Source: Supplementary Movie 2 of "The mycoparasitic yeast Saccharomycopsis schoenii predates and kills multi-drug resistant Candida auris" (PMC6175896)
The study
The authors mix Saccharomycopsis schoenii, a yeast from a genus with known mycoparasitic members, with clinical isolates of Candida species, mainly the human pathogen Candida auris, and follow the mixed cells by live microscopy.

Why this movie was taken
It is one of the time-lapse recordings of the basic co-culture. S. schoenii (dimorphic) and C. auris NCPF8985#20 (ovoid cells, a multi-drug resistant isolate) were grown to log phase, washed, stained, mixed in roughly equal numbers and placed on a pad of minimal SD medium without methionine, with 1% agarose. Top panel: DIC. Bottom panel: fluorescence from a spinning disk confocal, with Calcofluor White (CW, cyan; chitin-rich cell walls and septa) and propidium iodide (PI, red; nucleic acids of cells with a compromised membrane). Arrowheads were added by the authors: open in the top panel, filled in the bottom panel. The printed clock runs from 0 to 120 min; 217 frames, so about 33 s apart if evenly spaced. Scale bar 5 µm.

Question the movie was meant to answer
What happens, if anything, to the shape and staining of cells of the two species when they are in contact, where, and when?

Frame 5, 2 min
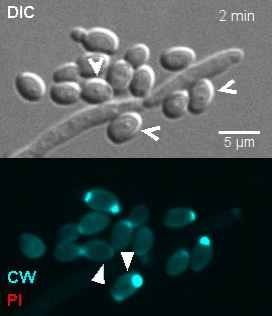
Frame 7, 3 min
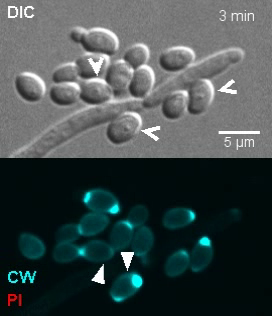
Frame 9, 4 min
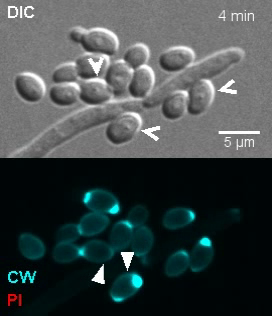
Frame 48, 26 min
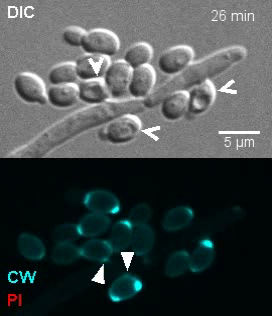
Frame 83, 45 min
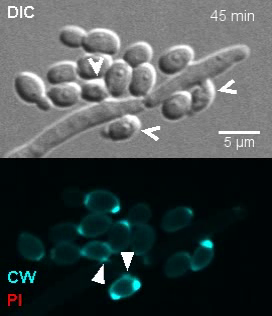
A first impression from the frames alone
A similar 10-12 min interval from prey vacuolation to abrupt collapse in all three victims. Seen: the vacuole-like body appears at about 17-18 min (near the tip), 22-23 min (above) and from 24 min (below). Collapse follows at about 27-28, 34-35 and 34-35 min. Onsets differ by about 6-7 min, but the interval is about 10, 12 and 10-11 min. In each cell the body vanishes or rearranges abruptly before the wall draws in. Known: S. cerevisiae prey vacuolate before shrinking (PMC6508603), and yeast vacuoles hold hydrolases. Inference: after a committing step, vacuole swelling and then rupture may set the time of death, so the prey's own vacuole could help to kill it. A fixed peg growth time is the main alternative. Three cells on one filament cannot prove a fixed interval.

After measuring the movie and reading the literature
Attacked yeast changes abruptly minutes after vacuolation
When the predatory yeast attacks Candida auris, a clear vacuole-like body appears in the prey and is lost, or the cell caves in, 8 to 15 minutes later in all 18 cells that could be timed (19 examined), but the films do not show that this body causes the death.

Whether the prey's own vacuole helps to kill it cannot be tested in these films: there is no vacuole marker, no vacuolar mutant and no usable peg clock. The one available test, whether the body goes before the cell narrows, came out against a general rule. Of nine cells, body loss is first in three (all in Movie 2), about simultaneous in three, and narrowing is first in three. In another cell, k, the body persists after the cell deforms.

The timing itself is real but narrower in meaning than first written. In Movie 2 the clear round body appears at about 17, 22 and 24 min and is lost at about 27.5, 34.2 and 34.2 min, giving about 10, 12 and 10 min in three of three cells. Each loss is that cell's largest one-frame change, while neighbours and background stay still. But this is loss of the body. The main step in outline area comes later, about 15, 19 and 12 min after body onset, which is not a similar interval.

The body-onset interval repeats in both other movies. Eighteen of nineteen examined cells could be timed: mean 11.0 min, SD 1.8, range 8.3 to 14.7. Only eight of eighteen fall in the proposed 10-12 min; fifteen fall in 9-13 min. The change is abrupt in fourteen of eighteen and gradual or weak in four. Three of the eighteen are attached daughters, so there are fifteen independent attacks. Onsets were scored by eye, unblinded, mostly in author-marked cells. In the Movie 1 mother a later choice of onset would give only 4-5 min. An automatic fit gave a similar mean but also returned intervals in unattacked cells, so it adds little.

My preferred reading, an inference at about 60%, is that the peg's breach sets the pace and the vacuole change is a consequence. A fixed peg clock is not excluded; bud scars hide two of three pegs. Two cells on one filament losing the body in the same frame interval is one coincidence.

The source paper already reports vacuolation followed by collapse 'within minutes' and scores attacked cells by vacuolation. I opened Fig. 1 and the supplement's text, not the images of Fig. 2 or Figs S1-S2. The nearest paper, PMC11392346, gives about 25 min, or as little as 16, from peg to loss of nuclear GFP in S. cerevisiae. What is left as new is the measured interval in one C. auris isolate and the mixed order of events: a modest addition.

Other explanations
1. Vacuole rupture as an active killer (first reader). For: body lost first in 3 of 9 cells; vacuoles hold hydrolases (established knowledge). Against: simultaneous in 3 and reversed in 3 of 9, plus cell k; no marker; PI, the only death stain, comes 40-60 min after body loss in Movie 2. ~15%.
2. Fixed peg growth or digestion time. For: peg-side CW at B brightens from ~15 to 23 min, before or with body onset. Untested at A and C, where bud scars saturate. Compatible with the preferred reading, not excluded.
3. Predator-wide pulse. For: B and C, on one filament, lose the body in the same 33-s frame interval. Against: 1 pair only; A on the same filament differs by ~7 min; the filament shows only moving granules. ~5%.
4. Focus, splice or stage artefact: excluded for Movie 2 by still neighbours and background.
5. Selection: cells were mostly chosen by the authors' arrows and by having a clear body, which may narrow the spread. Not excluded.

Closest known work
Nearest, opened: PMC11392346. S. schoenii on S. cerevisiae H4-GFP, 29 predation events; ~25 min from peg CW to loss of nuclear GFP, as fast as 16 min; shrinkage follows; daughters die with mothers. Differs: other prey, peg-to-nuclear-signal interval; my word search found no passage on vacuoles.
PMC6175896 (source, opened): same movies and the vacuolation-then-collapse order; no interval.
PMC6508603 (opened): S. cerevisiae prey vacuolate, then shrink and lose H4-GFP; hourly counts; no vacuolation-to-collapse interval in the passages read.
PMC7064782 (opened): rocaglates disrupt vacuoles and trigger a death programme in C. auris; different trigger, no predator or rupture timing.
PMC13608737, PMC12857228 (opened by word search): no matching vacuole timing found.
PMC8623074 (abstract only): drug-induced vacuole membrane permeabilization in S. cerevisiae death.
Left as new: only the measured interval and its spread in one C. auris isolate, and the mixed order of body loss and shrinkage.

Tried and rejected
Whole-frame jump, focus or splice artefact in Movie 2 (rejected). Filament event at A's loss: a moving granule. Automatic changepoints as independent proof: controls also return intervals. Polar CW area: drifts in controls, used only for direction. Peg clock at A and C: hidden by bud scars. Cell k: onset ambiguous, not timed. Rupture always before shrinkage: rejected, 3 of 9 cells.

